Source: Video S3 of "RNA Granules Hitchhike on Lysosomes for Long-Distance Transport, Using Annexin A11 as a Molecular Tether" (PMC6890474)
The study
The authors use live imaging, proximity-labelling proteomics and in vitro assays to study how RNA granules, which have no membrane, are moved within mammalian cells and neurons, and test what annexin A11 (ANXA11), a protein mutated in some ALS patients, does in it.

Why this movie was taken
It is a light-activation experiment in living human U2OS cells. Green is mEmerald-G3BP1 (RNA granules); white/grey is LAMP1-HaloTag (all LAMP1-positive vesicles are called lysosomes here); red is Opto-ANXA11, ANXA11 fused to CRY2olig-mCherry, a light-responsive domain used to make the protein oligomerise under 488 nm light. Cells were heat shocked at 43 °C for 15 min beforehand so that G3BP1 stress granules were visible, then exposed to 488 nm light during confocal time-lapse imaging. The top panel is a wide view; the four panels below are closer views, presumably enlarged from the same cell. The printed clock runs from 00:00:00 to 00:03:20 (read as h:min:s), over 21 frames, so about 10 s apart. No scale bar is visible.

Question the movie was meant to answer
During 488 nm light exposure, what happens to the Opto-ANXA11 signal, and how are it, the RNA granules and the lysosomes positioned relative to one another over time?

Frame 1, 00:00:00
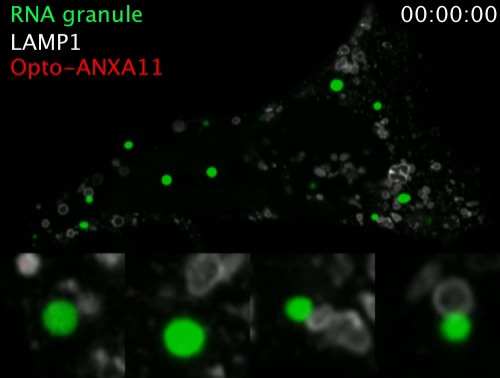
Heat shock will have stalled translation in this U2OS cell, and G3BP1 has condensed, presumably with the released mRNAs, into about a dozen granules. Most are compact and round, as expected of membraneless condensates shaped by surface tension. LAMP1 marks the limiting membranes of lysosomes, many seen as rings around an unlabelled lumen and crowded into one side of the cell. They leave a large oval area almost empty. It has slightly more diffuse G3BP1 and round, nucleolus-like voids, so it is probably the nucleus. Two G3BP1 bodies fall inside its outline and may be nuclear, or lie just above or below it; the rest are cytoplasmic stress granules.

ANXA11 is a plausible tether: in other work, its disordered N-terminal region engages RNA granules and its annexin core binds acidic phospholipids in response to calcium (PMC11928461). Here CRY2olig will force ANXA11 to oligomerise under 488 nm light, testing where the assemblies form.

At the start, Opto-ANXA11 shows no clear clusters; most of it is probably diffuse and too dilute to register. Granules and lysosomes are not uniformly separate, however. In two enlarged views a granule already abuts a lysosome, in another one lies close beside a LAMP1 vesicle, and in the last a gap remains. Contact in one optical plane does not prove attachment, so the informative change will be ANXA11 recruitment and whether contacts persist.

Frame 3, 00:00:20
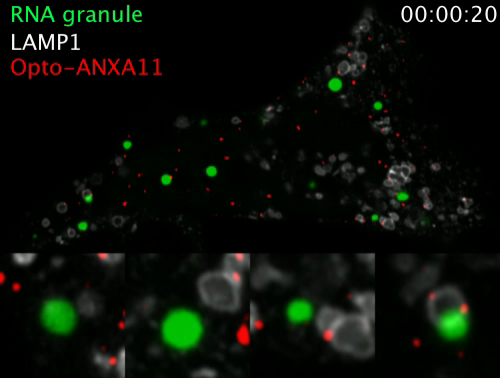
Blue light has driven Opto-ANXA11 to self-assemble: a few faint clusters at 10 s become about forty puncta across the cell by 20 s. This is too fast for new synthesis. More likely, photoactivated CRY2olig crosslinks ANXA11 already present, and many small assemblies nucleate at once from the dilute pool.

Some puncta sit on lysosomal membranes, consistent with ANXA11's lipid-binding core, but many touch none. About a fifth appear inside the outline of the probable nucleus, where no lysosome is in view, so assembly does not seem to require one. In other cells CRY2olig clusters form in nucleus and cytoplasm alike (PMC5482817), so the nuclear puncta may report the light-responsive domain more than ANXA11's targets. The assemblies also remain distinct from the G3BP1 granules, whose interiors stay unfilled; at most a punctum touches a granule's edge.

Granule-lysosome contact so far varies. In the third enlarged view the granule touches a LAMP1 vesicle through 10 s, then a gap opens, so that contact was transient or the vesicle moved. In the fourth, contact persists, and a new ANXA11 punctum lies on the lysosome beside the interface. It is placed where a tether could act, but since the contact came first, it cannot have created it.

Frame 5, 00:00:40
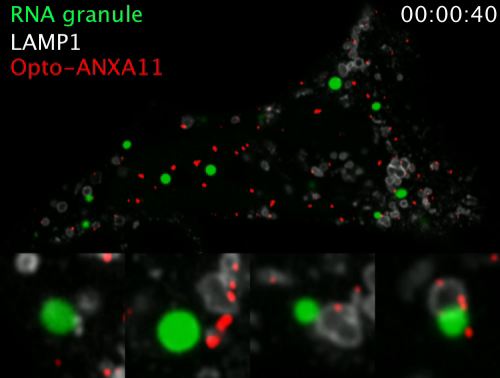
Opto-ANXA11 assemblies are now growing as well as multiplying: cluster number rises from about 40 to 60 between 20 and 40 s while mean size rises too, and some become elongated or lobed. Growth is strongest inside the probable nucleus, where mean in-plane area more than doubles, against about 30% elsewhere. Continued recruitment from the dilute pool and sticking together after collision would both do this. Irregular outlines suggest clusters that do not quickly relax into droplets, unlike the round G3BP1 granules, which still exclude them.

The assemblies are also appearing between the two organelles. In the second enlarged view, a large cluster comes nearer the granule by 30 s, and by 40 s it is a chain between granule and lysosome, with a little LAMP1 signal at its granule-side end. In the third, ANXA11 sits on the granule's lysosome-facing edge at 30 s across a gap from the lysosome. By 40 s the lysosome touches the granule again, with a punctum on its own rim a short way from the contact. That fits capture by a tether, but no cluster marks the contact itself, so chance contact remains possible. In the fourth, ANXA11 at the lasting contact has enlarged, and another punctum has reached the granule's free edge. The first granule gains a small LAMP1 neighbour without visible ANXA11, so proximity does not require a detectable cluster.

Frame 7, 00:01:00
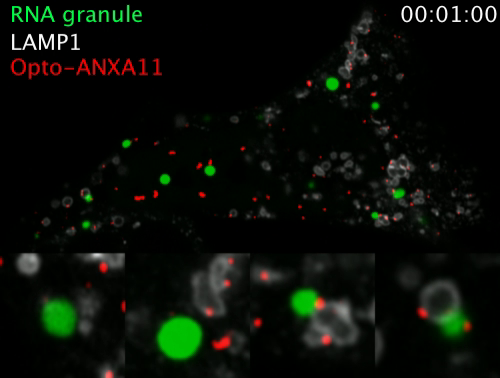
Opto-ANXA11 now occupies a granule-lysosome interface as a bridge should. In the third enlarged view a punctum lies between the G3BP1 granule and the LAMP1 membrane at 50 s and is still there at 60 s. It may be the one that sat on the lysosome's rim at 40 s, carried round as the lysosome shifted, or a cluster returning to focus. It overlaps only the granule's rim, suggesting surface adhesion rather than mixing of the two condensates.

Elsewhere the link is looser. In the second view the chain fuses or compacts into one elongated cluster, then sits beside a small LAMP1 vesicle, apart from the granule, while another punctum marks the large lysosome's granule-facing tip. In the fourth, the interface punctum is almost lost from view yet contact persists, with ANXA11 on the outer sides of both organelles; smaller, unresolved assemblies could still hold them. The first pair still lacks visible ANXA11 at its interface.

Inside the probable nucleus, assemblies keep enlarging, to roughly three times the mean in-plane area of those elsewhere, and one meets the edge of a G3BP1 body there. They stay out of the nucleolus-like voids, as clusters confined to nucleoplasm would. With no lysosome in view there, this growth says little about tethering.

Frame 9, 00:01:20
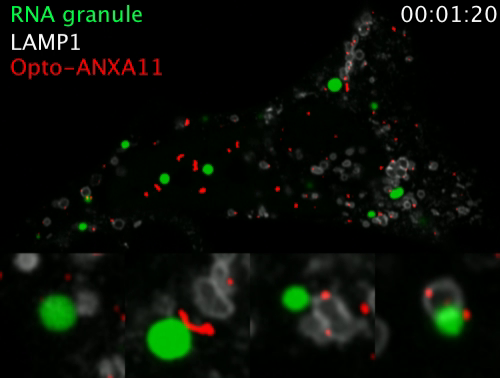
Opto-ANXA11 contacts are turning over, so a visible bridge at this stage is not a permanent lock. In the third enlarged view the punctum still spans granule and lysosome at 70 s, but by 80 s a narrow gap separates the granule, and the punctum stays with the lysosome. ANXA11 probably grips the membrane more firmly than the granule's surface, although contact outside this plane could remain.

The second granule shows the opposite trend. By 70 s, ANXA11 overlaps its edge and LAMP1 signal reaches its surface; by 80 s a long, bent assembly lies against the granule on the side facing the large lysosome, without clearly reaching that lysosome. Its shape suggests clusters joining end to end without rounding up, and its sudden appearance suggests that it also moved into focus.

In the fourth view the granule overlaps the lysosome's outline more deeply, with faint ANXA11 near the interface. The first pair also stays in contact, still without visible ANXA11 there, so endogenous or undetected tethers may suffice.

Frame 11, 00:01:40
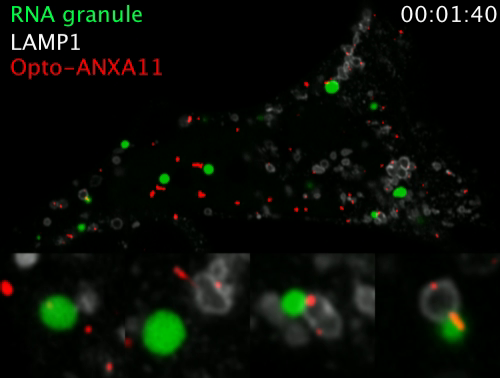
Opto-ANXA11 clusters held on different organelles now seem to join into a bridge. In the fourth enlarged view, two puncta are present at 90 s, one at the lysosome-granule interface and one at the granule's free edge, where ANXA11 has been visible since 40 s. By 100 s a single rod runs from the lysosome's rim across the granule, with about the area of the two together, so end-to-end fusion is likely. It could lie over the granule rather than inside it. This pair has stayed together while ANXA11 at its interface came and went.

In the third view, ANXA11 stays on the lysosome's granule-facing side as an elongated patch at 90 s, and by 100 s a compact punctum again joins granule and lysosome. The bridge was therefore lost only briefly, which fits a membrane-held cluster repeatedly catching the granule surface.

The second granule's association did not last: the long assembly has left its surface by 90 s, and at 100 s a rod, probably the same one, points at the large lysosome with its thin end. The first pair remains close, with only a faint ANXA11 spot overlapping the granule away from its LAMP1 neighbour. Clustering thus favours some contacts without securing all of them.

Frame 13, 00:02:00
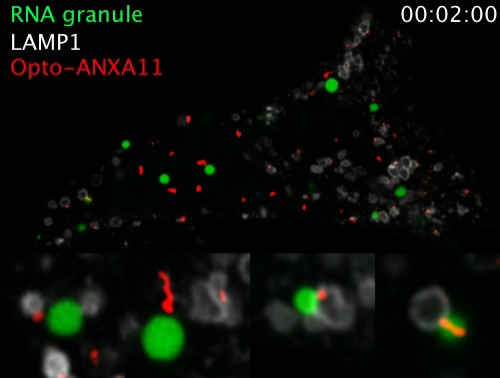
Opto-ANXA11 assemblies now behave differently depending on what they touch: those between a lysosome and a granule stay put, while free ones drift and tumble. In the third enlarged view the bridge persists through 110 s, when it is briefly elongated, and 120 s, the granule pressed against the lysosome. In the fourth, the rod keeps one end at the lysosome's rim while it lengthens and bends across the granule. Rod and granule swing together relative to the lysosome, supporting a physical link, though the rod could still lie over the granule.

Beside the second granule, the rod swings away from the large lysosome; by 120 s a longer, bent assembly has its thick end almost at the granule, without bridging the two. The first granule keeps its LAMP1 neighbour, and a second vesicle has appeared on its opposite side by 120 s, carrying or touching ANXA11 near the granule. A narrow gap remains, so this is a possible encounter rather than a tether.

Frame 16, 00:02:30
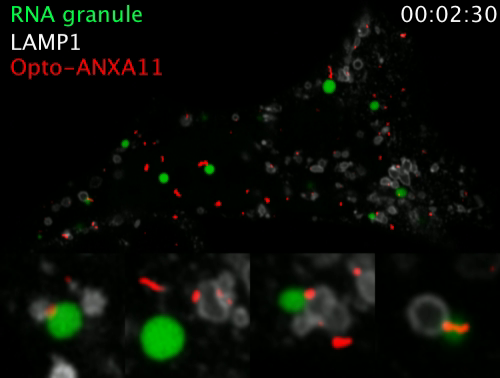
Opto-ANXA11 has turned the first pair's possible encounter into a bridge. At 2:10 ANXA11 between the newly arrived LAMP1 vesicle and the granule has two lobes, one against the vesicle and one on the granule's rim. By 2:20 it is a single punctum that stays through 2:30, while the original neighbour remains close on the opposite side with no visible ANXA11. A membrane-borne cluster catching the granule surface would explain this, as would its joining the faint ANXA11 already seen on the granule.

In the third view, granule and lysosome draw slightly apart at 2:10 with the punctum spanning the gap, and it stays at their junction through 2:30. The granule looks oval by then, but it was about as oval at 1:30, unbridged. It also dims abruptly at 2:10, probably by leaving focus, so its shape is poor evidence of pulling. A larger free cluster passes close by without joining.

In the fourth, the rod keeps one end at the lysosome's rim as it and the granule beneath it swing further round together, though the granule is fading from the optical plane. The second granule remains unbridged: its long assembly drifts off, while ANXA11 on the large lysosome does not reach it. Being near both organelles is therefore not enough; the cluster probably has to engage both surfaces.

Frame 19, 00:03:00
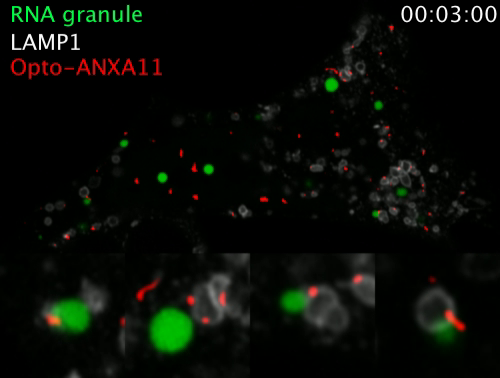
The ANXA11 bridge on the first pair is holding, with the punctum at the granule's rim beside the vesicle and the original LAMP1 neighbour still close on the other side. At 3:00 the granule is modestly oval along roughly that line, its long axis about a fifth longer than its short one. A soft condensate pulled by a membrane-held link could deform this way, but at 2:50 it was nearly round, and it was almost as oval at 1:50, before this vesicle was in view. Rotation or ordinary shape fluctuation explains it as well.

The second lysosome carries three discrete ANXA11 patches that stay with its rim from 2:40, showing that membrane-bound clusters are retained while the long free assembly nears it at 2:40 and then swings off. Granule and lysosome draw almost together by 2:50, but the nearest patch does not touch the granule, so this looks like approach without a visible bridge.

The third punctum stays on the lysosome at the junction as the free cluster leaves, though by 3:00 a thin gap separates it from the dim granule. In the fourth, the granule swings back round the lysosome while the rod, its end still at the lysosome's rim, hardly follows, so the rod comes to lie along the granule's flank. Such slipping favours loose surface contact over embedding in the condensate.

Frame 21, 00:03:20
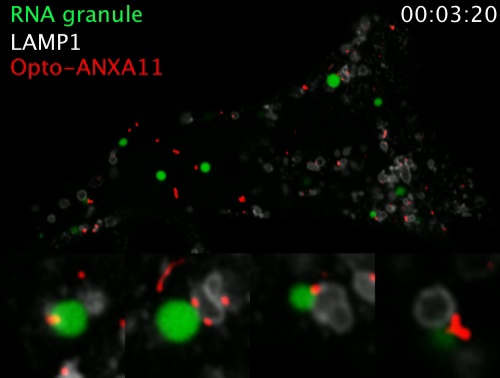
The membrane-held ANXA11 patches on the second lysosome have now met the granule. The three patches keep their places on the rim through 3:10, while the nearest is still clear of the granule. By 3:20 granule and lysosome have closed together with one patch at the interface and a second near the granule's edge. The long free assembly stays apart, so membrane anchoring probably lets a patch be carried to the granule.

In the fourth view, granule and lysosome separate at 3:10 with the rod spanning the gap, good evidence for a physical bridge. By 3:20 it is thicker and forked, probably through another cluster joining, as the granule dims out of focus. The third punctum again touches both granule and lysosome. The first granule is nearly round at 3:20 with ANXA11 still at its rim, so its oval shape was brief and need not mean that the bridge had been pulling.

Light-induced ANXA11 clusters thus come to lie at all four interfaces, but some contacts preceded them, so bridging is supported rather than proven.

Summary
Heat shock condenses G3BP1 into rounded RNA granules, and blue light makes CRY2olig oligomerise ANXA11, a candidate link between these granules and lysosomal membranes. At 0:00, Opto-ANXA11 was almost undetectable as clusters, though some granules already lay against LAMP1 vesicles. Faint clusters appeared by 0:10 and about forty by 0:20, too fast for new synthesis. By 0:40 there were about sixty, larger and some elongated or lobed.

Clusters then sat on lysosomal rims, at granule edges, free in the cytoplasm or inside a lysosome-free area that is probably the nucleus, without visibly filling granules. In the third enlarged view, ANXA11 bridged the two organelles by 0:50, lost the granule at 1:20, rejoined it by 1:40 and stayed at the junction through 3:20, with a thin gap at 3:00. In the fourth, two puncta apparently joined at 1:40 into a rod spanning an existing contact. The first pair gained a bridge to a newly arrived vesicle around 2:10 to 2:20, and the second granule met lysosome-borne patches by 3:20. ANXA11 probably stays anchored to membrane and catches the granule surface.

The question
Opto-ANXA11 changes from barely detectable to many bright clusters within 20 s, then forms larger and often elongated assemblies, with the greatest enlargement inside the probable nucleus. The movie answers this clearly (0:00, 0:20, 0:40). Visible clusters later halve, from about 60 at 0:40 to about 30 at 3:20, and their total in-plane area falls by about 40%, so coalescence alone cannot explain the loss; defocus or bleaching probably contributes.

Positioning is answered partly. Clusters come to lie between granules and lysosomes, as at 1:40, 2:30 and 3:20, and the rod spanning a gap at 3:10 supports a physical bridge. However, contacts seen at 0:00 preceded visible clusters, many clusters touch neither organelle, and the enlarged pairs were selected. With one optical plane and no light-insensitive or CRY2olig-only control, the movie cannot show that ANXA11 causes or maintains attachment.

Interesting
1. Free ANXA11 assemblies become rods, bent chains or forks instead of rounding up (0:40 to 3:20). They may be gel-like, or coat unlabelled membrane. The shapes are clear, the material state uncertain. FRAP, a membrane dye and correlative electron microscopy, with CRY2olig alone as a control, would help.

2. Some assemblies grow inside a lysosome-free oval with two nucleolus-like voids that they never enter, so they are probably nuclear. From 1:00 to 2:00 they average about three times the in-plane area of clusters elsewhere. CRY2olig itself clusters in nuclei in a speckle-like pattern (PMC5482817), so this may reflect the optogenetic domain, with membrane anchoring keeping lysosome-bound patches small as a further possibility. I am fairly confident of the size difference and less so of the compartment. A DNA dye, CRY2olig alone and a lipid-binding mutant would separate these.

3. Two bridges may form when a lysosome-side cluster joins one on the granule: in the fourth view, puncta at the interface and the granule's free edge at 1:30 become one rod of about their summed area by 1:40, and in the first view two lobes at 2:10 become one punctum by 2:20. ANXA11 self-association could then complete the tether. Confidence is moderate for the fourth view and low for the first, since movement through focus could mimic fusion. Faster three-dimensional imaging, or two differently labelled ANXA11 pools, would test it.

